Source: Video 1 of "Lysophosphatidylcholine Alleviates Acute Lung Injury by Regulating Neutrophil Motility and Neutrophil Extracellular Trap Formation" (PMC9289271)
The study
The authors test how the lipid 18:0 LPC affects neutrophil behaviour in a lipopolysaccharide (LPS) model of sepsis and lung injury in mice, and in human neutrophils.

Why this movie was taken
It belongs to the phagocytosis assay. Neutrophils isolated from mouse bone marrow were spread on a fibronectin-coated dish and given pHrodo Green E. coli BioParticles, with or without 30 µM LPC. The results text says LPS was present; the methods for this assay do not mention it. The frames carry no treatment label; from file order this is probably the dish without LPC, but that is unsure. Left panel, "Merged": transmitted light plus green. Right panel, "GFP": green channel alone, the pHrodo signal, which brightens in acidic compartments such as phagosomes. Widefield microscope, 37°C. The printed clock runs from 01:00:00 to 02:00:00 (h:min:s), about 2 min per distinct frame. Scale bar probably 20 µm, as in the matching figure.

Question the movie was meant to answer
Do neutrophils take up the E. coli particles under this condition, and how does the green signal change over time?

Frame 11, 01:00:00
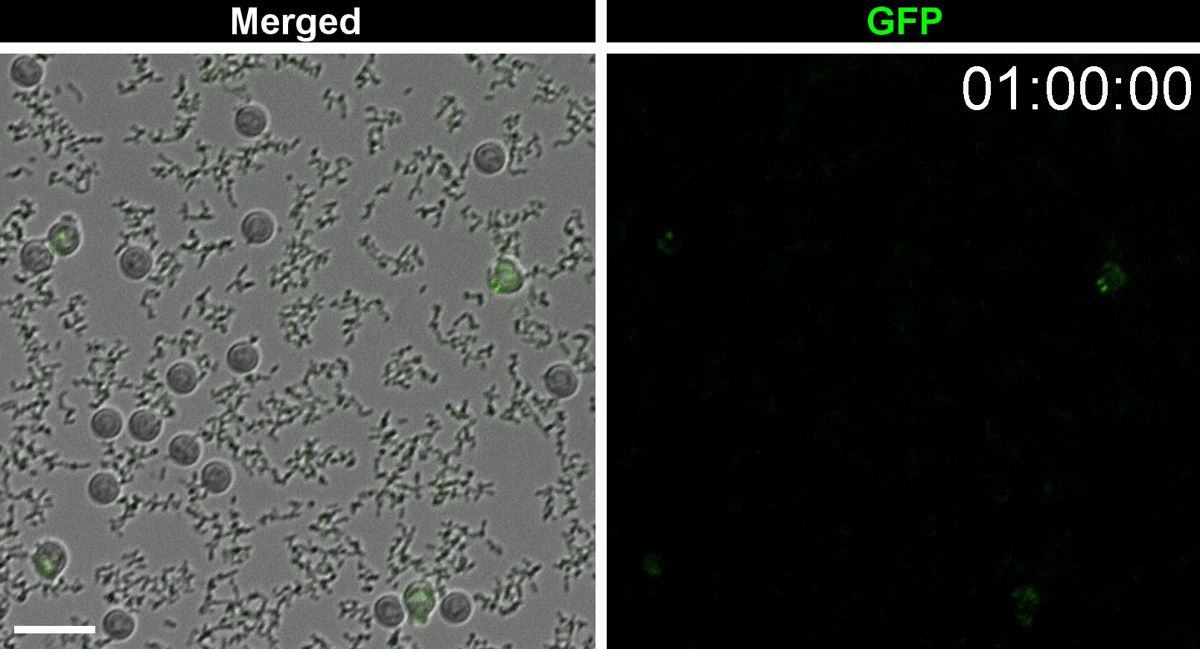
Mouse bone-marrow neutrophils sit among a dense lawn of E. coli particles, and a few have already begun handling prey. Neutrophils normally find bacteria by crawling and probing, bind them through pattern-recognition receptors, or Fc and complement receptors if the particles are opsonised, then drive actin-rich membrane around them to seal a phagosome. Granules and proton pumps then load it with enzymes and acid. pHrodo on the particles reports that acidification rather than binding. In human neutrophils fed yeast, phagosomes first turn alkaline, to about pH 8.5, and hold there for up to 30 minutes (PMC6405516), because the NADPH oxidase burst consumes protons, so signal can lag uptake. The assay asks how many neutrophils engulf particles, how fast they acidify them, and whether LPC changes this.

Here, about four of some twenty neutrophils carry pHrodo signal. In the brightest cell, near the upper right, it is concentrated in two or three spots at one edge over a weaker haze, probably particles in acidifying phagosomes. The free rods stay nearly dark, as expected at neutral pH. Most cells are round, about 8 µm across and unlabelled, with no obvious leading edge, so they look little polarised; dark, uptaken particles cannot be excluded. The clock starts at one hour, so the labelled cells probably met particles before filming.

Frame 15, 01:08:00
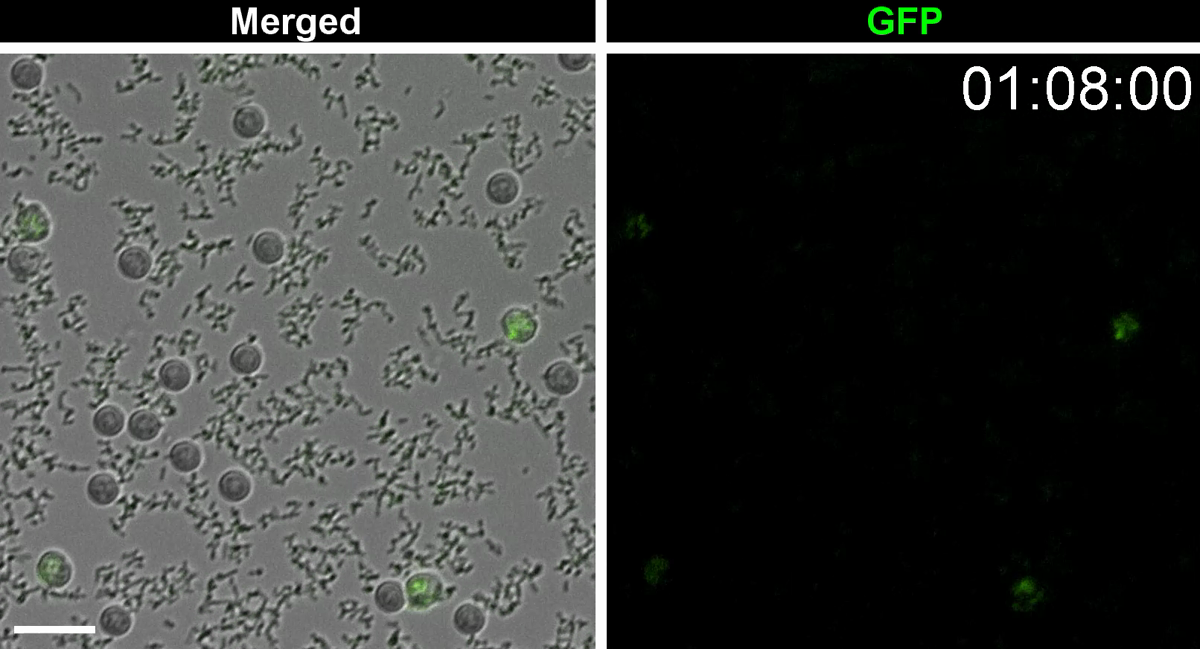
The neutrophils that already held acidified prey are the ones actively changing shape and foraging, and most of them are gaining acidified prey. Summed over the whole cell, pHrodo signal rises by roughly half in the lower-left feeder, two thirds in the one near the bottom and four fifths in the upper-left one, which crawls about 8 µm onto a clump of particles. Changes of shape alone should not raise a whole-cell total, so continuing acidification, perhaps with new uptake, is the likelier reading.

The brightest cell gains only about a tenth. It stretches out by 01:02, travels about 13 µm across a neighbouring clump and rounds up by 01:08. Much of that clump has gone from view, although some particles are left trailing behind, so it probably engulfed part; particles hidden beneath the cell would look the same. Actin-driven protrusion probably powers both the crawl and the uptake. Its few edge spots become a larger patch, consistent with phagosomes being gathered.

No new cell lights up: still four. Several unlabelled neutrophils shift by up to about 8 µm while staying round, which suggests weak adhesion and passive drift more than crawling. Uptake is therefore uneven, perhaps reflecting differences in priming, adhesion or viability.

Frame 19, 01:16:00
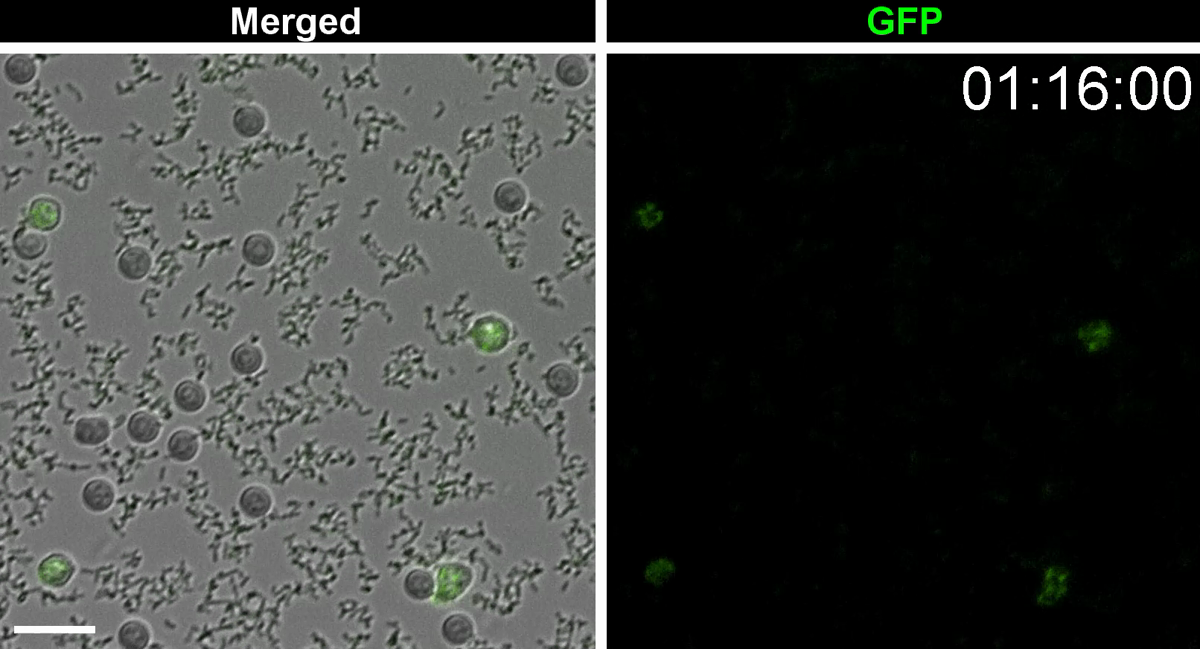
The four neutrophils that already hold acidified prey keep crawling and feeding, and pHrodo signal now rises in all of them. Whole-cell totals climb by about 70% in the upper-left and lower-left feeders, 40% in the one near the bottom and 30% in the upper-right one. The lower-left feeder gains that much while barely moving, so it is probably acidifying prey it already held. Rounding up makes signal look more compact but should not raise the total.

The upper-right feeder elongates by 01:10, moves about 8 µm along the next particle clump and rounds up by 01:16. The near end of that clump disappears as the cell passes, though much remains beside it, so some fresh uptake is likely.

The labelled cell near the bottom moves about 7 µm, then stretches toward particles by 01:16, its phagosome signal spreading along its length. An unlabelled neighbour stays in contact and shifts with it, so it is probably being towed by cell–cell adhesion. The upper-left feeder's neighbour turns pale and overlaps it from 01:10, probably lifting out of focus.

One unlabelled neutrophil in the left cluster turns angular at 01:14 and stays slightly elongated, perhaps early activation. The other unlabelled cells stay round but shift in different directions, which argues against one bulk flow. No fifth cell lights up.

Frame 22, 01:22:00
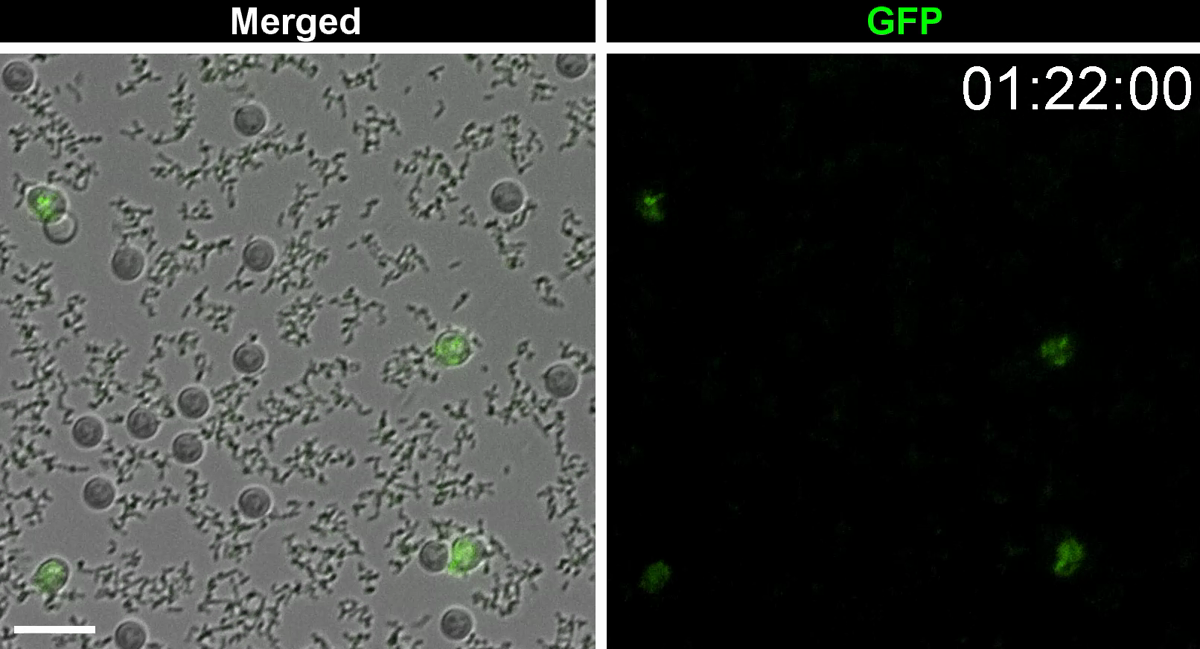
The same four neutrophils do all the visible feeding, and the cell near the bottom and the upper-left one show the clearest gains. The bottom cell crawls about 8 µm into the particles ahead of it. Its pHrodo signal condenses from scattered spots into a larger, brighter mass, and its whole-cell total rises by about half, so more prey is being acidified rather than the same signal merely concentrating. Its unlabelled partner moves a similar distance in contact with it, which strengthens the towing idea.

The upper-left feeder gains almost as much, developing a bright core by 01:20 while moving only 2–3 µm, which points to maturing phagosomes. Its pale unlabelled neighbour swings around it, probably raised above the focal plane and only weakly attached to the dish.

The upper-right feeder repeats its cycle: it elongates at 01:18, travels about 10 µm and rounds up by 01:22 at the next clump. Part of the clump it passed is gone or displaced, so it probably ate some particles, although its signal rises only by about a fifth, as does that of the lower-left cell.

The angular unlabelled neutrophil is round again from 01:18, which weakens my earlier suggestion of activation.

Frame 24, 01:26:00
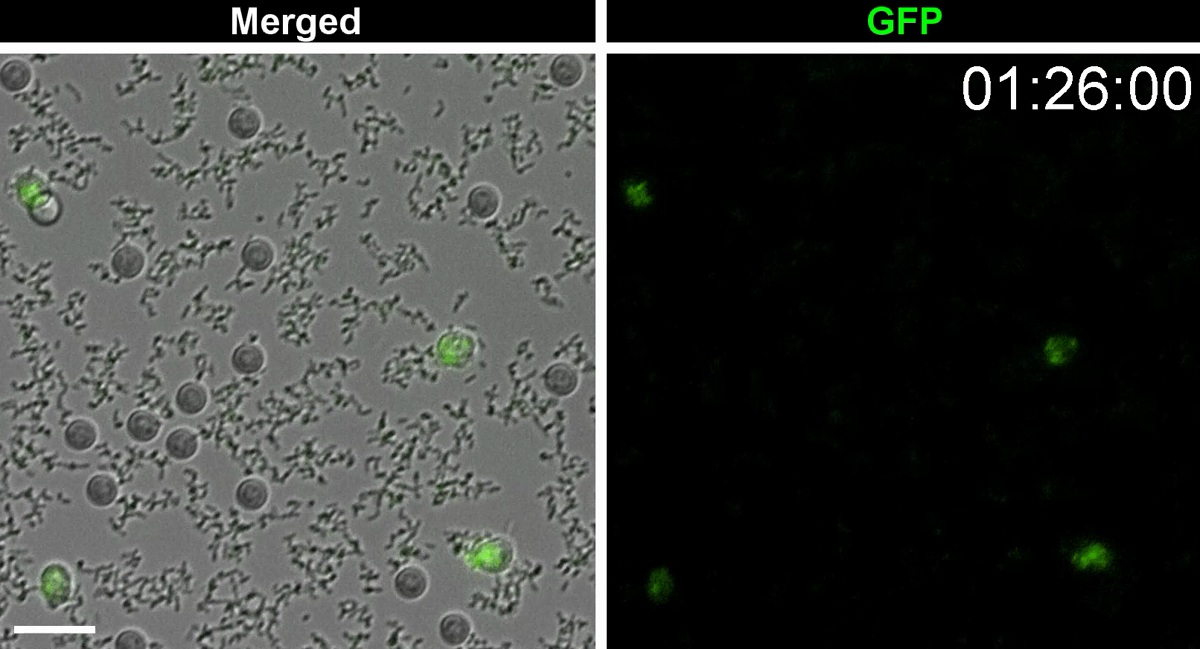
The cell near the bottom remains the most active feeder, and it now parts from its unlabelled companion. By 01:24 the companion has come loose and lies below and behind it, still round, while the feeder advances about 6 µm with a tuft of particles at its rear. Their contact was therefore weak and reversible, which fits towing by cell–cell adhesion rather than shared crawling. By 01:26 the feeder's whole-cell pHrodo signal is about a fifth higher and sits toward its rear, leaving a clear zone at the front. This suggests polarity, with an actin-rich front probably excluding phagosomes, while the higher total points to further acidification rather than tighter clustering alone.

The upper-left and lower-left feeders gain nearly as much. The upper-left one moves about 5 µm, its pale neighbour overlapping it at 01:24 but remaining attached, and the lower-left one elongates while barely travelling. The upper-right feeder stays at its clump, briefly elongating at 01:24 and rounding again as its phagosome signal rearranges without clear gain.

No fifth neutrophil lights up. An unlabelled cell shifts about 6 µm while still round, so displacement alone does not indicate activation.

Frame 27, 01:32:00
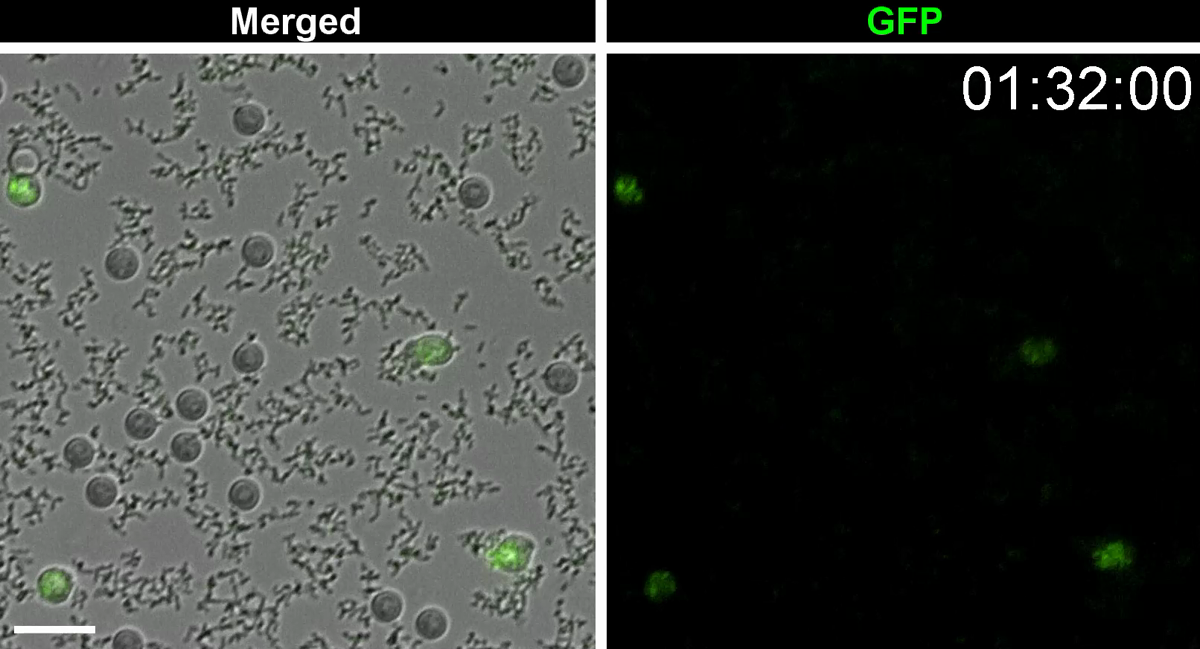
The feeders keep crawling and rearranging their phagosomes, but acidified signal no longer rises in all of them. The upper-right neutrophil pushes about 5 µm onto its clump and lengthens by 01:32, while its whole-cell pHrodo signal falls step by step, by about a quarter, and becomes more even. Over the same minutes the upper-left and lower-left feeders each gain about an eighth and the bottom one holds steady, so general bleaching is unlikely. Flattening alone should spread the signal rather than lower its total. The cell may be lifting out of focus as it climbs over particles; a rise in phagosome pH or loss of prey is possible but untested here.

The cell near the bottom advances about 5 µm, dragging particles at its rear. Its signal splits into lobes, then regathers across more of the cell body, so the earlier clear front was transient.

The upper-left feeder's pale neighbour crosses over it by 01:30 to the opposite side, still in contact, which supports loose tethering. The lower-left feeder rounds up in place. Two round, unlabelled neutrophils below the bottom feeder drift 6–8 µm, and no fifth cell lights up.

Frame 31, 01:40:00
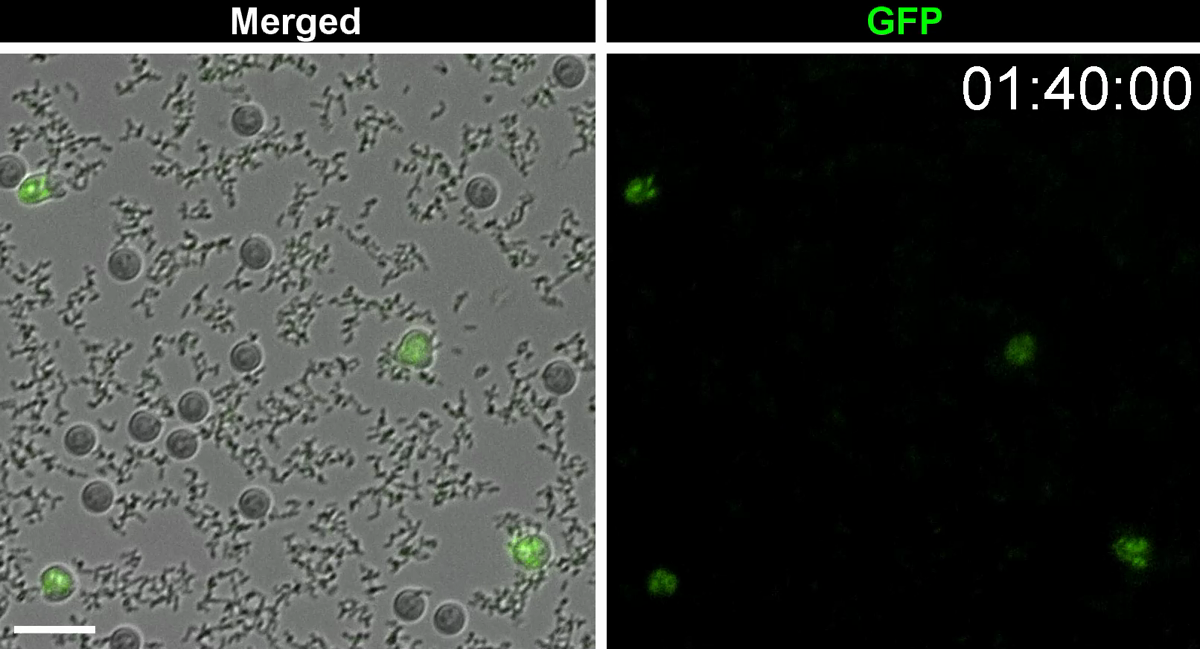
The feeders are now mostly handling the prey around them rather than travelling far, and acidified signal rises again in three of the four. The upper-right neutrophil pushes about 4 µm further into its clump, keeping its earlier direction, and rounds up by 01:36. Its pHrodo signal looks dim and even, yet its whole-cell total climbs back by about a fifth. A fade that reverses is not bleaching; returning focus, reacidification or fresh uptake could each explain it.

The upper-left feeder gains about a sixth. By 01:40 it elongates and sends a narrow extension into the particles beside it, probably actin-driven probing or uptake, while its neighbour swings alongside and turns dark again, fitting a return to focus. The lower-left feeder gains nearly a fifth without travelling.

The neutrophil near the bottom advances about 5 µm with particles still at its rim. Its phagosome signal gathers into a bright core by 01:36, then divides into lobes by 01:38 with little net gain, probably as phagosomes are reshuffled inside the cell.

The two unlabelled neutrophils near the bottom separate, then close up again while staying round, consistent with passive movement. There is still no fifth labelled cell, so recruitment into visible feeding remains absent.

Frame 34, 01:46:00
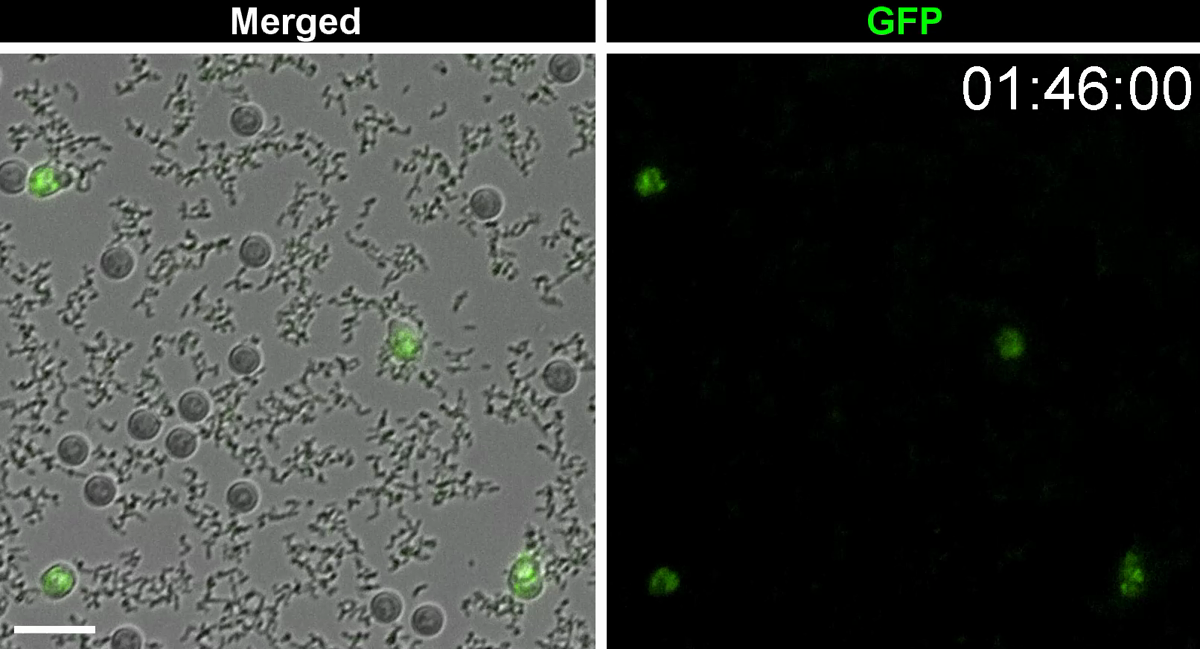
The cell near the bottom is again the most mobile feeder. It turns from its earlier path and crawls about 6 µm, stretching along the new direction by 01:44, probably through actin-driven protrusion at its front and contraction behind. Its pHrodo signal spreads into several distinct bodies along that axis without overall gain, so acidified phagosomes seem to be carried and rearranged rather than multiplied. Particles remain at its trailing edge, perhaps bound but not engulfed.

The upper-left feeder instead gains about a sixth. It stays in contact with the particle clump, advances about 3 µm and shortens with compact, brighter signal, its neighbour still beside it, so it is probably acidifying prey taken there.

The upper-right feeder shifts only 2–3 µm within its clump. Its whole-cell signal rises by about a fifth to 01:44 and slips back by 01:46 to about a tenth above 01:40, close to its level before the fade, which argues against bleaching. The lower-left one barely travels or changes.

The round, unlabelled pair near the bottom moves about 6 µm together, roughly at right angles to the nearby feeder, suggesting local drift or loose coupling. No fifth neutrophil shows acidified prey.

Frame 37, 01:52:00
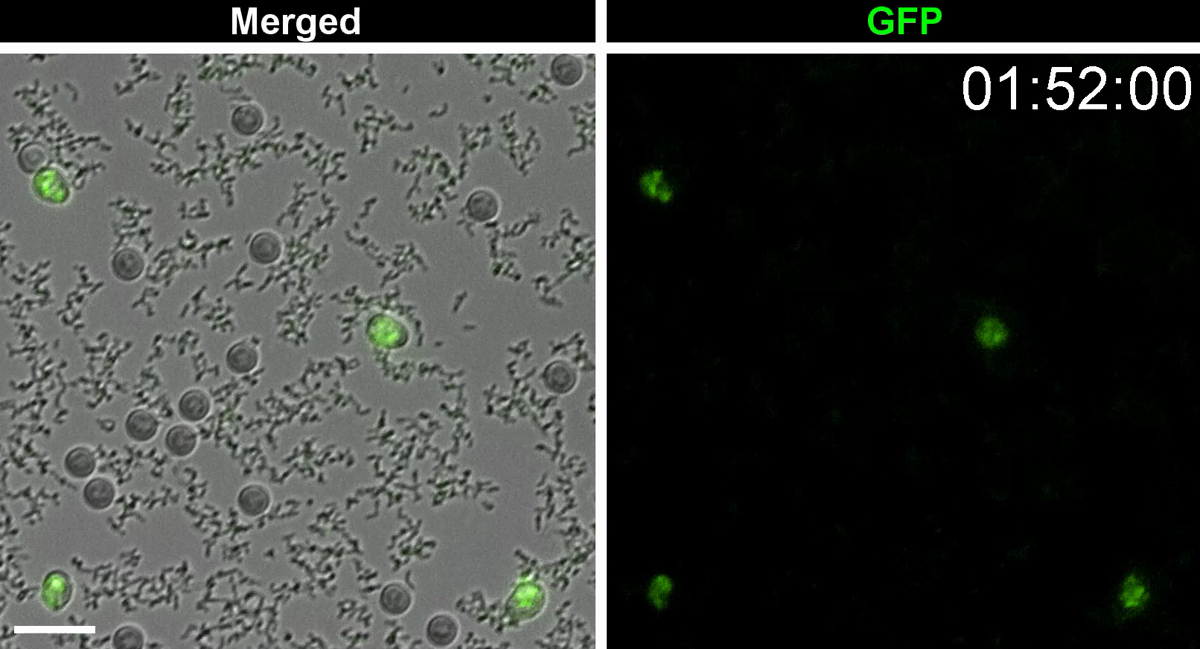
The upper-right neutrophil now carries more acidified signal than at any earlier time. Its whole-cell pHrodo total rises by about 30% as it crawls about 6 µm through its clump and lengthens slightly by 01:52, with brighter bodies showing within the haze and particles left in a string behind it. Its outline also becomes clearer, so returning focus contributes, but the total exceeds its peak before the fade by nearly a third. Further acidification, perhaps of newly taken prey, is therefore likely.

The cell near the bottom advances about 5 µm, then shortens and rounds while its phagosome signal gathers into a lobed mass and gains about an eighth. Particles stay behind it, so contact does not ensure engulfment. The lower-left feeder elongates with little travel, its prey shifted to one side and its signal about a tenth higher. The upper-left feeder's neighbour swings from its flank to above it, pale on the way, still loosely tethered.

The bottom unlabelled pair drifts apart, while two in the left cluster come into contact, all still round. After 52 minutes, no fifth neutrophil shows acidified prey.

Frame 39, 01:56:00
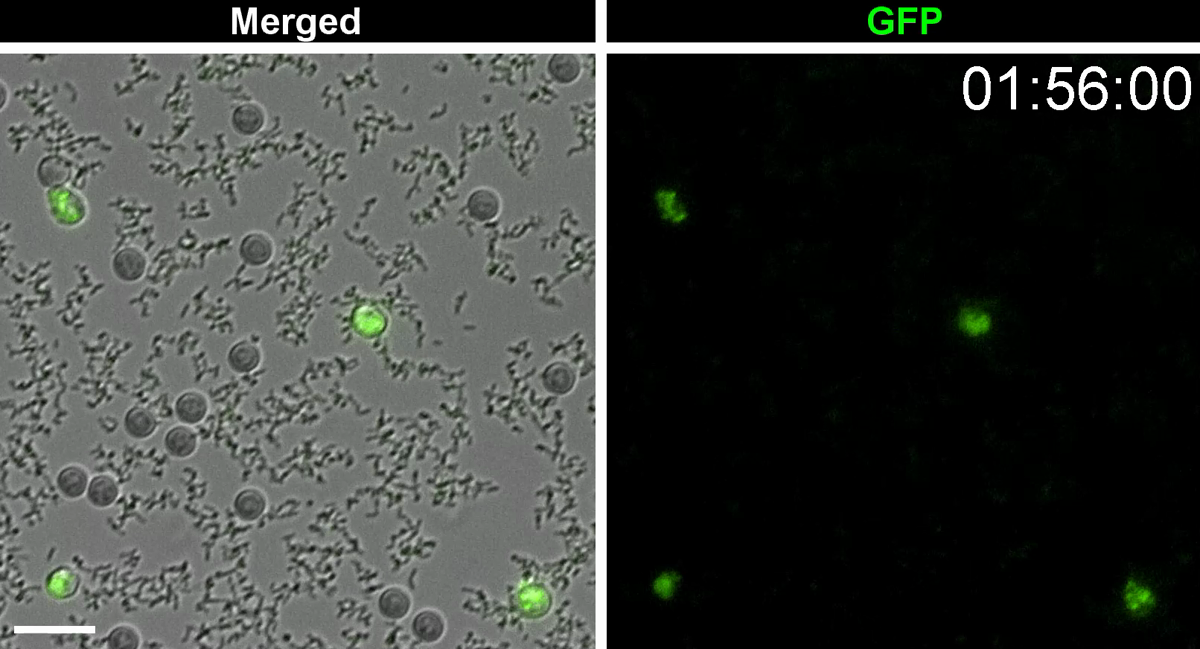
The upper-right and bottom feeders make a sharp late gain in acidified prey. The upper-right neutrophil moves about 5 µm further along its path and rounds up by 01:56 among particles, leaving cleared space behind. Its whole-cell pHrodo signal rises by about a third, and the bottom feeder's by about a quarter while it rounds up with little travel and particles at its rim. Rounding would compact the signal without raising the total, so further acidification is likely, although focus may add to it.

The upper-left feeder travels most and pulls its unlabelled neighbour along. It crawls about 6 µm away from the particles it had been working, stretching by 01:54 as its signal separates into two lobes, then shortening as they rejoin without net gain. This fits acidified phagosomes being carried through a cell that extends and then contracts its rear. The round neighbour follows behind, still touching, so the tether apparently bears load. The lower-left feeder rounds up and barely changes.

Two touching unlabelled neutrophils in the left cluster pivot around each other while staying round, consistent with weak anchorage. No fifth neutrophil shows acidified prey.

